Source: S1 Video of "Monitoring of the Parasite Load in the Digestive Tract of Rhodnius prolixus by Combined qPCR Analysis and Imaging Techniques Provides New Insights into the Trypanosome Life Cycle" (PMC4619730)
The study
The authors feed the blood-sucking bug Rhodnius prolixus, a vector of Chagas disease, on blood containing Trypanosoma cruzi, and follow the parasites in three gut segments (anterior midgut, posterior midgut, hindgut) by qPCR, bioluminescence and fluorescence microscopy.

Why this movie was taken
Bioluminescence has a high detection limit, so GFP-tagged parasites were used to look at individual cells in the gut. Adult female bugs were fed heat-inactivated rabbit blood with 10^7 GFP-expressing epimastigotes (Dm28c clone) per ml; guts were dissected in PBS, mounted under a coverslip and viewed unfixed by epifluorescence. Green is parasite GFP; there is no second marker. This is the anterior midgut; the caption says 7 days after infection, although the text cites the movie while discussing 24 hours. Single panel, no clock or scale bar; frame interval not stated, and many stored frames are repeats (about 79 of 849 distinct).

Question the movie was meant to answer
What do live parasites in the anterior midgut look like, where do they lie relative to the gut tissue, and how do they behave?

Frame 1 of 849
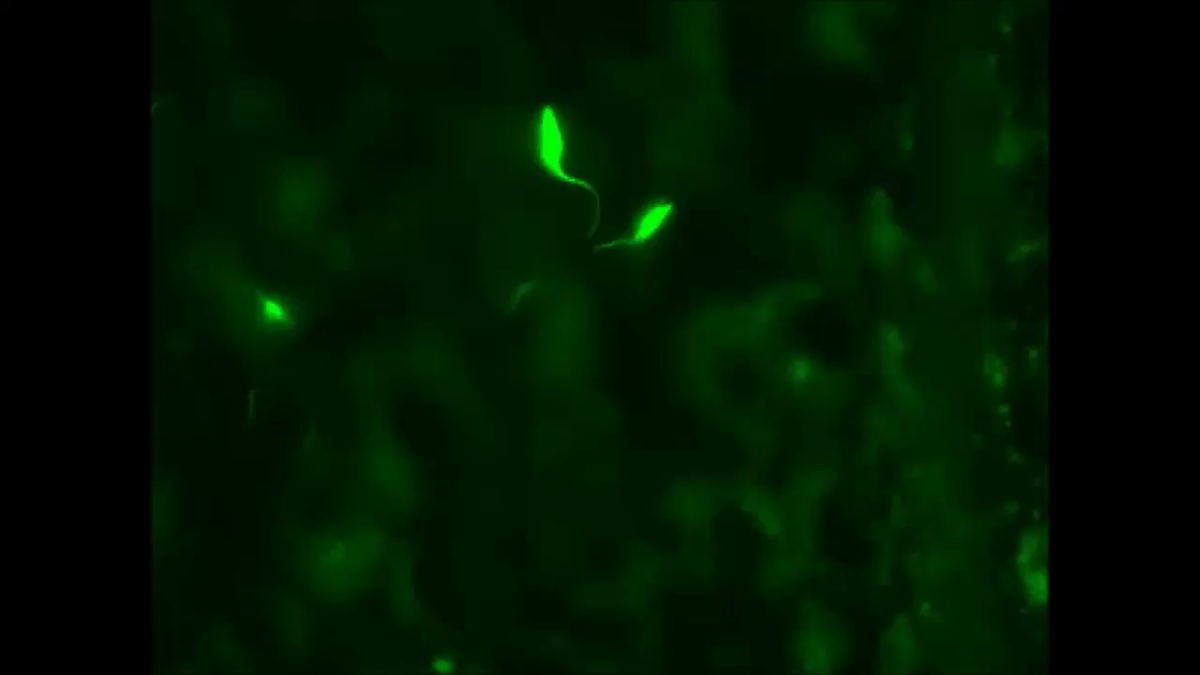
The anterior midgut of *Rhodnius* is a distensible sac that stores the blood meal and draws off its water, while most protein digestion happens farther back. *Trypanosoma cruzi* swallowed with the blood meets this compartment first, and other work shows it can be hostile, with haemolytic factors, bacteria and immune effectors. The movie asks whether parasites survive here, and whether they swim free or hold to the wall.

At the start, at least two parasites look intact: GFP fills their bodies brightly, as expected if the plasma membrane still holds in cytosolic protein. Each has a spindle-shaped body tapering into a long free flagellum, consistent with the epimastigotes that were fed, although without a kinetoplast marker the stage cannot be confirmed. In trypanosomatids the flagellum leads, and waves usually run from its tip to its base, pulling the cell forward. One flagellum here is bent in a curve that suggests beating, but a still frame cannot prove it. The two flagella point toward each other, probably by chance.

A smaller bright body to one side is probably another parasite, tilted or out of focus. The dim, blurred surroundings are probably autofluorescent gut tissue and contents. Neither clear parasite shows an obvious attachment, but depth is unresolved.

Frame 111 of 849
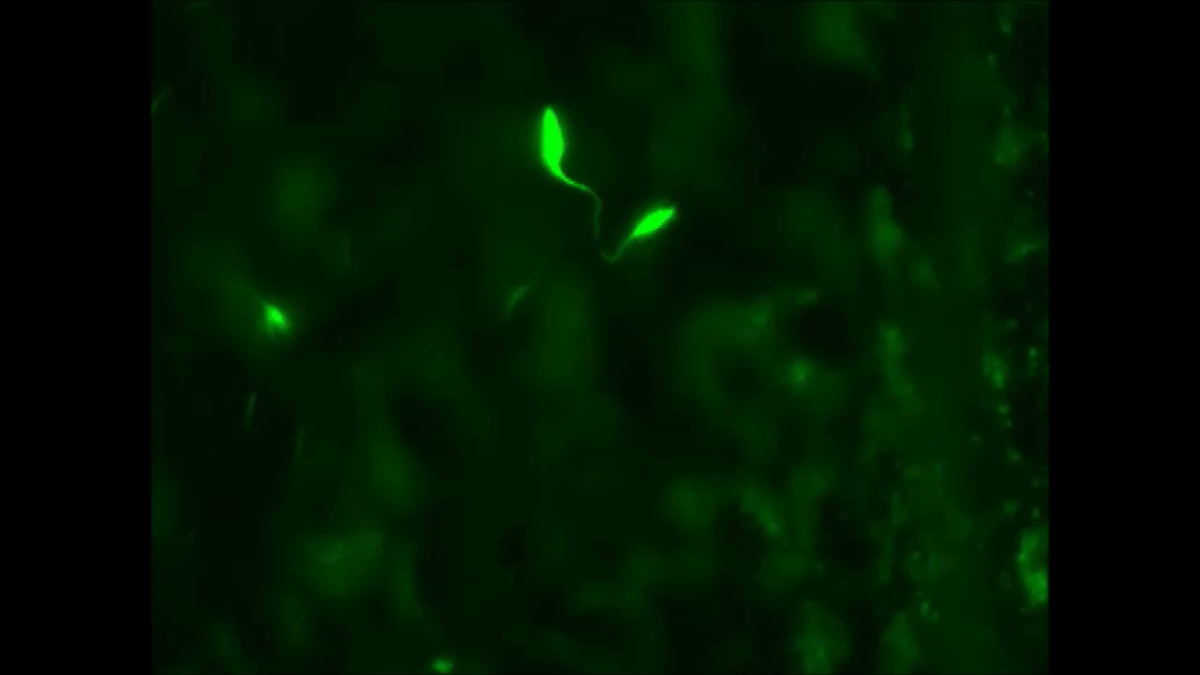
The smaller clear parasite is alive and sends a bend outward along its flagellum, but it does not travel. The bend starts where the flagellum leaves the body and moves steadily into the distal half, sharpening as it goes, while the body rotates about 15 degrees in reaction. This is probably active bending by ATP-powered dyneins sliding the axonemal microtubules, since flow alone would not be expected to carry a sharpening bend along the shaft. Base-to-tip is the opposite of the direction used for forward swimming; in *Leishmania* such waves rotate the cell (PMC7595685), which fits a body that turns without advancing. Widely spaced images could still mislead about direction.

The larger cell keeps the bend near its flagellar base and swings only the distal part outward, so no complete wave is seen there. Both bodies otherwise stay nearly in place, which confinement or a beat without forward thrust could explain; attachment to the wall is not shown. The side parasite, however, already slides past still tissue, so slow fluid movement is present. A faint sliver between the cells also changes curvature and may be another parasite's flagellum, mostly out of focus.

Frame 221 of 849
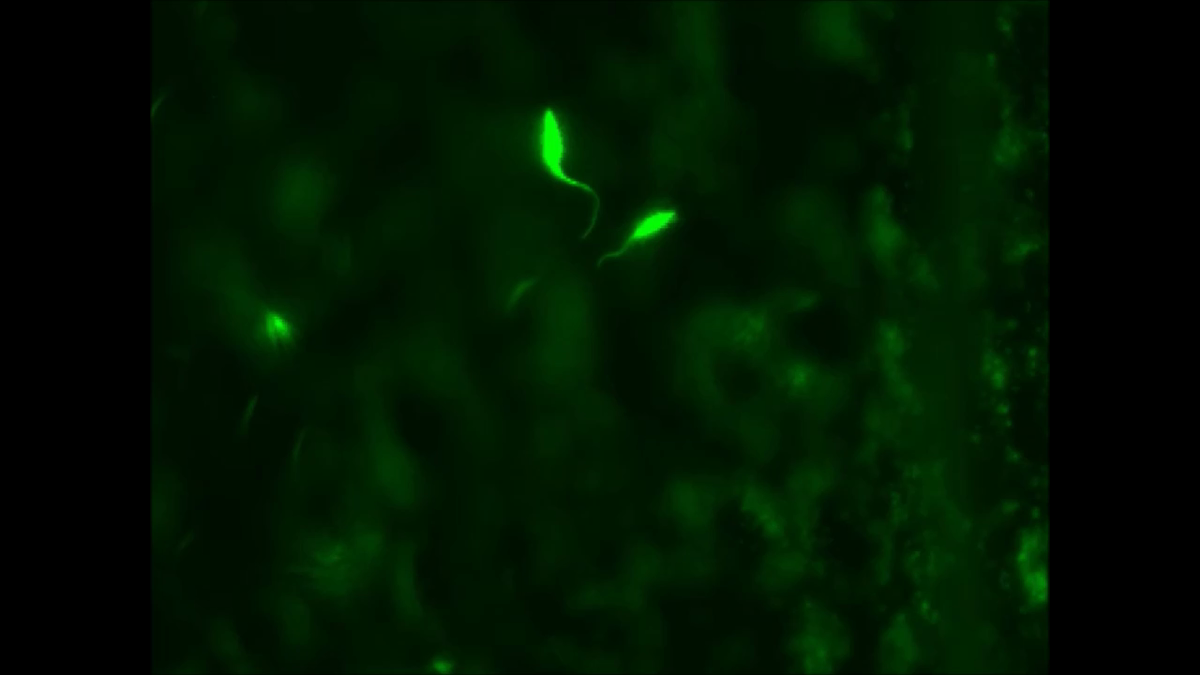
The smaller parasite completes its first stroke: the bend reaches the flagellar tip and runs off, leaving the flagellum nearly straight, and the body finishes turning. A new, gentler bend then forms mid-flagellum with the tip curving the other way, giving a shallow double curve, and the body rocks partly back. That coupling is expected of a cell that bends itself in fluid without being rigidly held. It strengthens the reading of a base-to-tip stroke, although beat frequency cannot be read without frame timing.

The larger cell keeps the bend near its flagellar base while its distal flagellum curls to the other side and stays curled, so any dynein switching there is confined to the outer part. The tips, which nearly met before, have separated, so the two cells are not lastingly joined there.

The out-of-focus parasite to one side drifts on and now looks forked at one end. It could be tilting, overlapping another cell, or dividing lengthwise with two flagella; this view cannot decide. The faint sliver bends again, strengthening its reading as a flagellum. The smaller clear body also begins a slight creep, while neither flagellar tip visibly grips tissue.

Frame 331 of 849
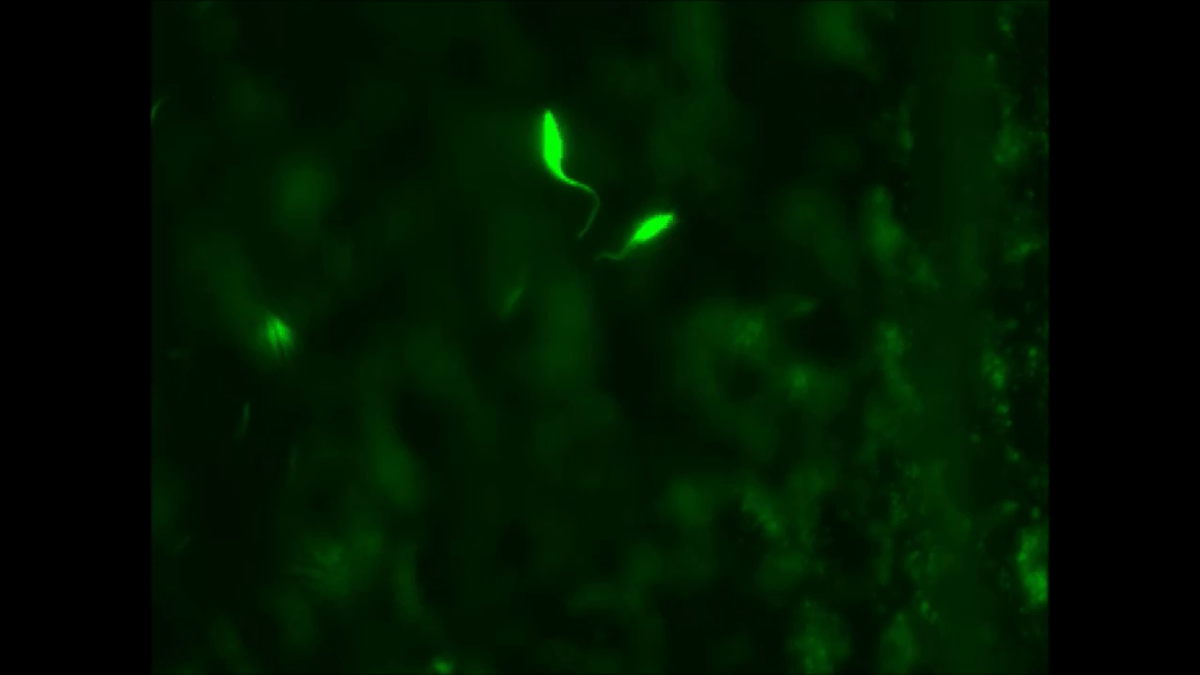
The smaller parasite's second bend stalls: it stays at mid-flagellum and deepens slowly instead of moving outward, lifting the distal part until the tip lies almost level. Sliding is probably building up locally without spreading along the axoneme, though sparse sampling could hide faster strokes. The body hardly rotates, in contrast to its turning while the first bend was travelling. The larger cell holds its basal bend and only carries the tip a little farther along its existing curl, so its bend is not travelling either, which would leave little thrust.

The faint sliver straightens and tilts more steeply, while the forked parasite drifts on and its prongs become easier to separate. Two lengthwise halves or overlapping cells both remain possible; no separation is seen. Thin slivers nearby, probably more parasites or flagella, slide in a broadly similar direction past still tissue, and the smaller clear cell creeps that way too. Because several cells share this motion whatever their flagella are doing, slow fluid movement is its likely cause.

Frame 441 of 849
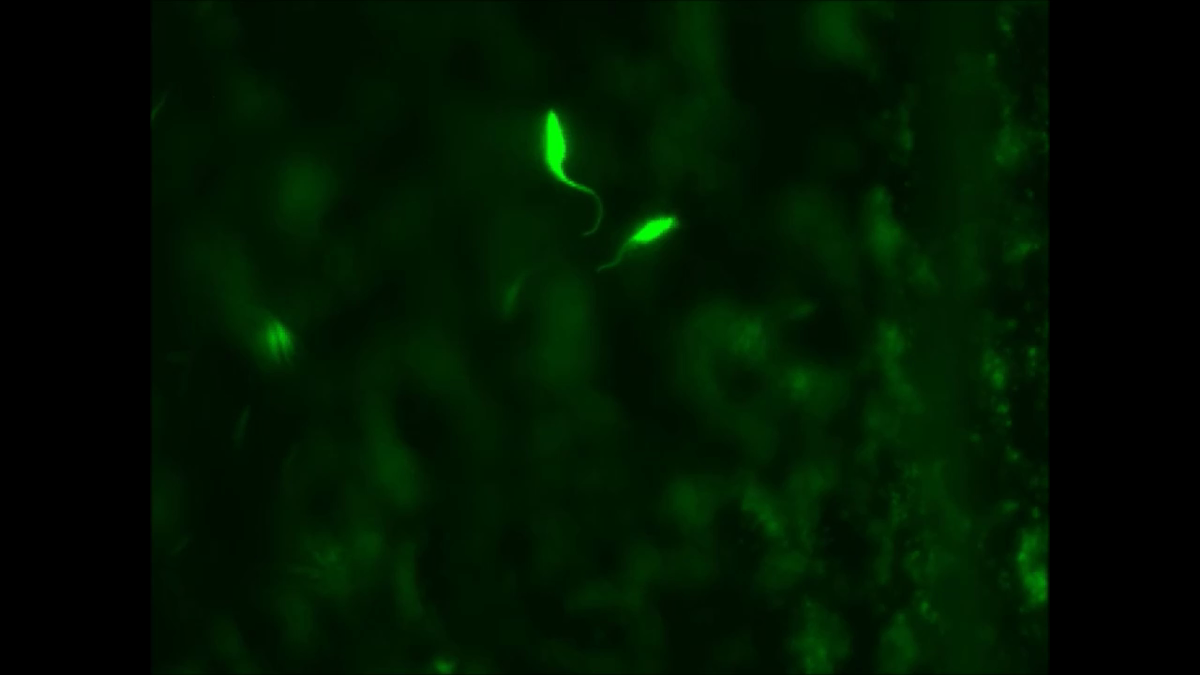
The smaller parasite finishes a second outward stroke. Its stalled bend deepens, then moves from mid-flagellum to the tip and flattens there, leaving the tip turned back down, while the body rocks again in the same sense as before but less far. Two bends have now passed base to tip in this cell, the second weaker. In other trypanosomatids base-to-tip beating rotates or reorients the cell rather than driving it forward (PMC7595685, PMC9536576), which would explain strokes that turn this body without moving it along. Aliasing by sparse images remains possible, but the bend advances smoothly from image to image.

The larger cell keeps its basal bend while its distal flagellum tightens into a hook, and its body rotates slightly and shifts sideways, probably from uneven dynein sliding near the tip. The smaller cell and the forked parasite instead creep together past still tissue, as slow fluid would carry them, and the prongs do not separate. Rigid anchoring of either clear body to that tissue looks unlikely. The faint sliver now shows a thicker part with a thin, curved extension, so it is better read as a whole out-of-focus parasite than as a lone flagellum.

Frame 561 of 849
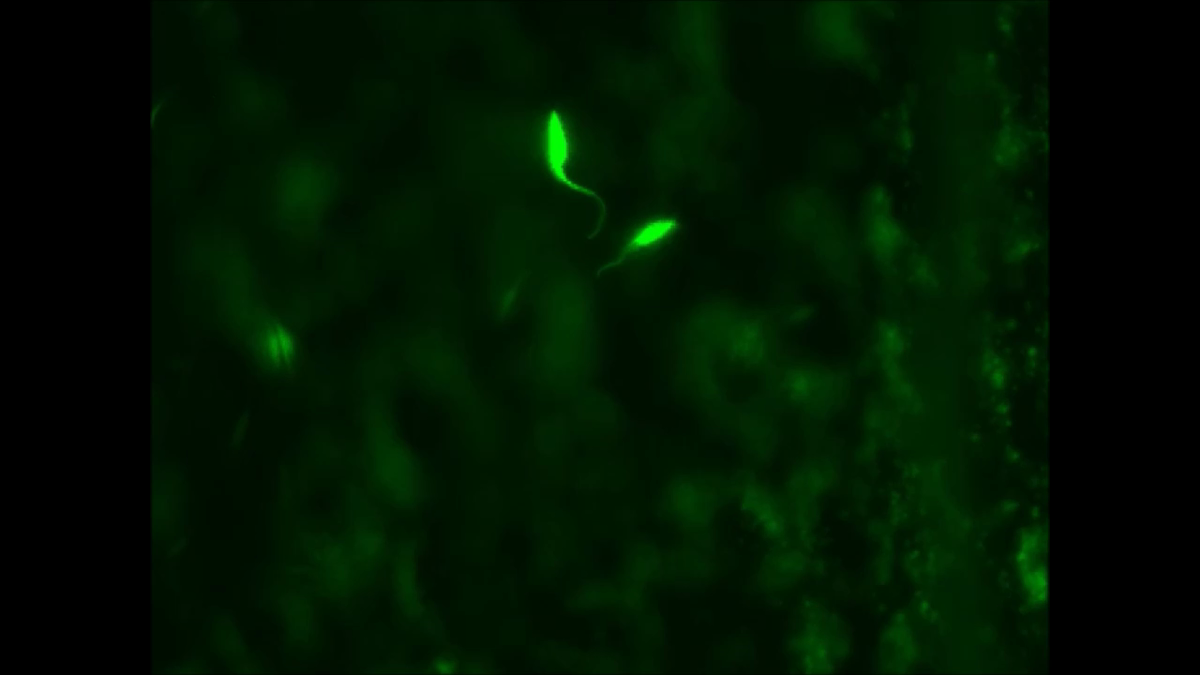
The two clear parasites have become quieter, and no third bend travels along the smaller cell's flagellum. It holds a shallow double curve whose tip shifts a little, while the larger cell keeps its basal bend and its distal hook tightens briefly, then opens slightly. With such small shape changes, the flagella are probably producing almost no thrust. Dynein activity may be low or poorly coordinated, perhaps because of the midgut environment, or because dissection, PBS and fluorescence excitation stress the cells. Sparse sampling could still miss brief beats.

The smaller cell and the forked parasite keep creeping the same way past still tissue, the forked one about twice as far. The larger cell moves less and mostly sideways. Slow fluid still explains the first two, even with the flagella almost idle, but a uniform stream would not give the larger cell a different course. The faint parasite beside them tilts, then partly recovers, so it may still be flexing.

The forked parasite's halves look like two parallel strips but do not separate, leaving division and overlap unresolved. The clear cells retain bright GFP and their shape, so poor motility here does not mean lysis.

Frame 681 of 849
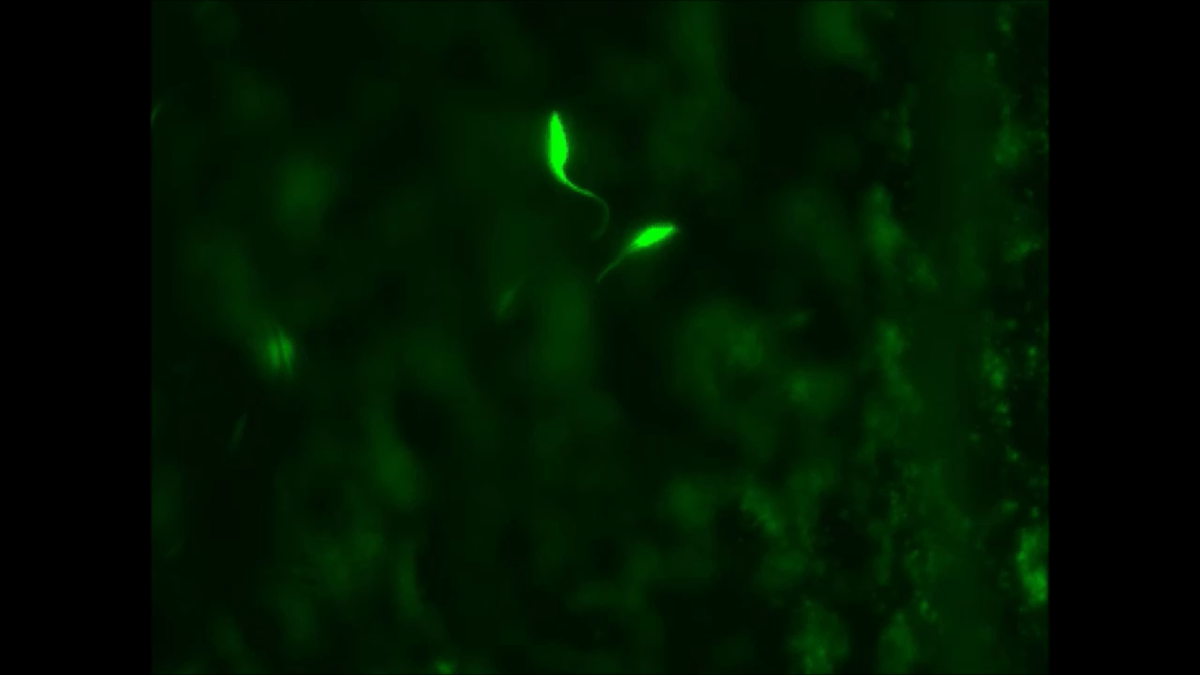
The smaller clear parasite slowly straightens its flagellum: its shallow double curve is held at first, then fades, leaving the shaft almost straight and pointing more steeply away from the body. The body pivots in the opposite sense as this happens. Such counter-rotation is expected when a cell bends itself without rigid anchoring, and is harder to explain by uniform flow. Dyneins may be reversing the bend, or they may be releasing it so that the elastic axoneme springs back; the images cannot separate these.

The larger parasite keeps its basal bend and opens its distal hook only slightly. Its body hardly moves, while the smaller cell and the forked parasite creep the same way, so the slow drift is uneven. Flow may differ with depth, or the larger cell may be partly held. My argument against attachment is therefore weaker for that cell.

The forked parasite's two strips remain together, so there is still no evidence of completed division.

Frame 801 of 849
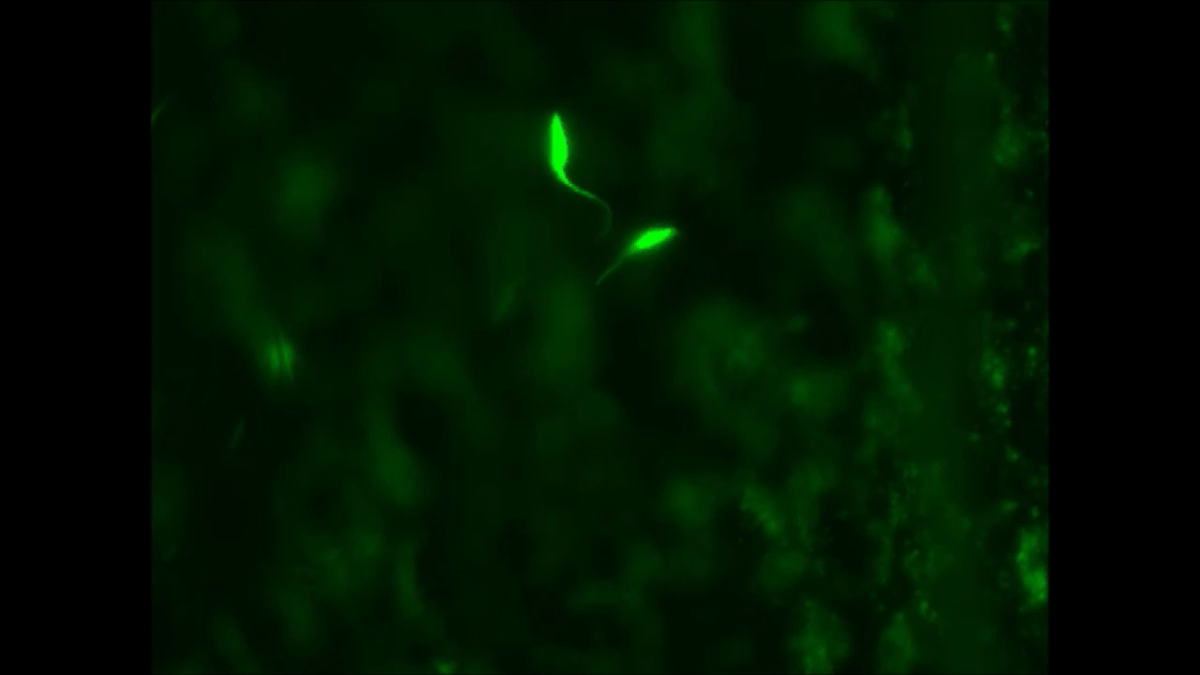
Both clear parasites are now nearly still. The smaller cell keeps its flagellum almost straight, and the larger one keeps its basal bend while its distal hook opens slightly. The flagella hold their shapes instead of passing bends along, so their dyneins are probably producing little coordinated sliding. The smaller cell's body no longer rocks, as expected when no bend is moving. Its failure to bend back suggests that its earlier straightening was not part of a regular beat cycle, although brief strokes could be missed.

The forked parasite and the smaller cell still creep past still tissue, which slow fluid explains without any swimming. The larger cell again moves only slightly, so whether it is weakly held or lies in slower fluid remains open. The forked parasite's strips stay together.

The faint neighbouring parasite dims strongly and blurs, and the larger cell's distal flagellum fades too. Leaving focus is likely, and bleaching probably adds, since parasite GFP weakens while the tissue glow hardly changes; for the faint parasite, lysis cannot be excluded. The clear cells keep their outlines and bright bodies, so quiescence or stress fits better than lysis for them.

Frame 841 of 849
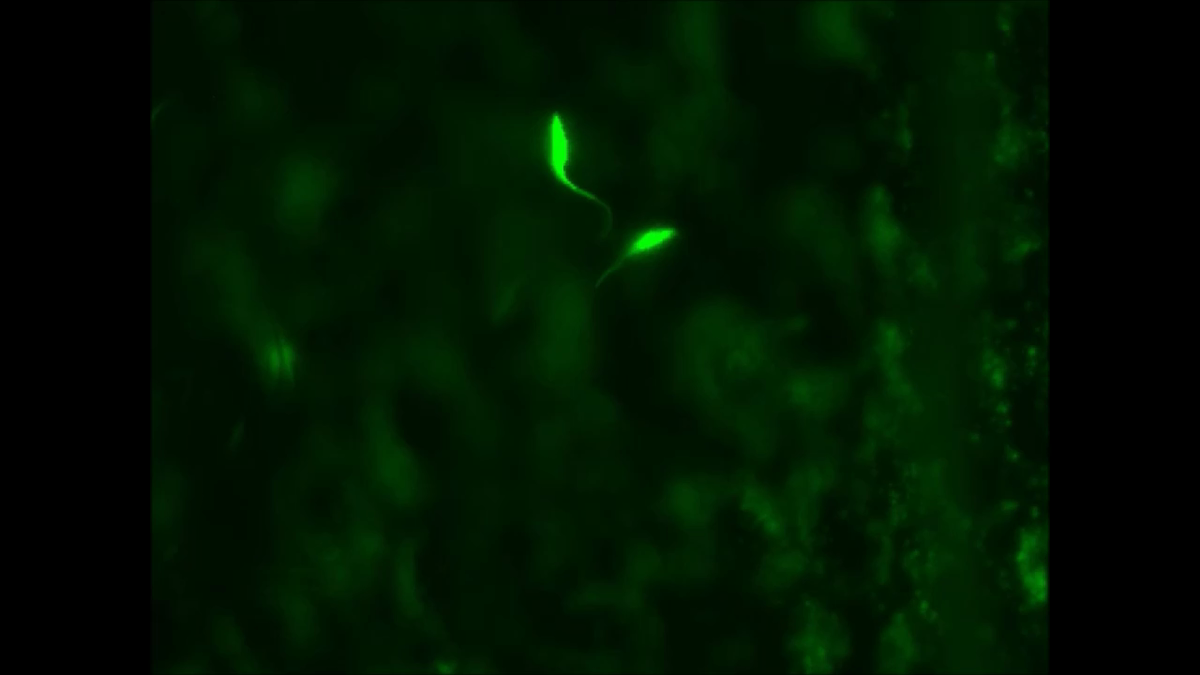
The two clear parasites are almost motionless, so their axonemes are probably generating very little new bending. The larger cell holds both its basal bend and its distal hook. The smaller cell's flagellum stays nearly straight, with at most a slight curve near the tip, too small to count as a stroke. The smaller cell and the forked parasite continue to creep, at about the same small step per frame as before. Their drift therefore goes on while the flagella are idle, which supports slow fluid rather than swimming as its cause.

Both cells still keep bright, GFP-filled bodies and tapered outlines, which argues against lysis but does not reveal whether they are resting, stressed or losing viability. The forked parasite's strips remain together, leaving division unresolved. Overall, the movie shows intact parasites in the anterior midgut preparation. One made two outward strokes that turned it without carrying it forward, the other only reshaped its distal flagellum, and both then fell quiet, with no clear attachment to the tissue. It cannot tell whether the midgut or the dissection and imaging caused this weak motility.

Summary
The anterior midgut stores the blood meal, and *T. cruzi* must survive there before moving farther back. In this dissected midgut, two clear parasites keep bright, tapered bodies with long free flagella throughout, so their membranes probably stay intact. The shapes fit epimastigotes, but stage is unconfirmed.

Real time is unknown, so frame numbers stand in. The smaller cell makes two outward strokes: a bend passes from flagellar base to tip in frames 1–151 and, more weakly, in about 331–441. Its body rotates about 23 degrees with the first stroke, rocks partly back, then turns less with the second. Dynein-driven sliding probably causes this. The larger cell keeps its basal bend and curls only distally into a hook. By 561 both are quieter; by 681 the smaller flagellum has nearly straightened, and by 841 both cells are almost still.

The smaller cell and several out-of-focus parasites creep broadly the same way past still tissue, probably carried by slow fluid. A side parasite resolves into two parallel strips that never separate, and another fades, through defocus, bleaching or GFP loss.

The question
Partly answered. Appearance is clearest: frames 1–841 show individual, elongated, flagellated parasites with bright bodies. Behaviour is partly shown: frames 1–441 show slow bending, including two base-to-tip strokes, without swimming away, and frames 681–841 show near-stillness. Sparse distinct images could hide fast beats or mislead about wave direction.

Location is poorly resolved. The clear parasites lie apart from each other, near blurred gut material. The smaller one drifts past it by about a third of its body length, which argues against firm attachment; the larger one moves about half as far and partly sideways. Without a tissue marker or depth, lumen and wall surface cannot be separated. One field also cannot show how typical these cells are, settle 24 hours versus 7 days, or separate midgut effects from preparation stress. In the same paper's posterior midgut movie, one parasite travels flagellum-first for several body lengths, so live imaging need not abolish swimming, although many of its neighbours stay put.

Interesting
1. The smaller parasite's bends run base to tip, opposite to the usual forward-swimming wave, and its body turns instead of advancing. In *Leishmania* this beat rotates the cell (PMC7595685), and in *T. brucei* it starts reorientation (PMC9536576). The outward passage is clear at this sampling; the true direction is less sure, because cultured epimastigotes can beat at 10–15 Hz (PMC4636178) and sparse images could alias such waves. The later quiet could come from the midgut, light or PBS. High-speed, low-light imaging could compare cells in midgut contents, PBS and culture medium, with varied exposure.

2. The side parasite looks like one spot at frame 1, forked by 221 and two parallel strips from 441 onward, while its peak brightness falls by more than half. It could be dividing lengthwise, which would mean growth in this compartment, but overlap, tilt or defocus could also split the image. Confidence in division is low. Confocal stacks with DNA and flagellar labels could count nuclei, kinetoplasts and flagella.

3. The two-strip parasite drifts nearly one body length of the smaller clear cell, over twice as far as that cell and about five times as far as the larger one. Flow may vary with position or depth, or the clear cells may be weakly held. The difference is fairly sure, the cause is not. Inert beads tracked beside parasites, with the wall labelled in three dimensions, would separate flow from adhesion.

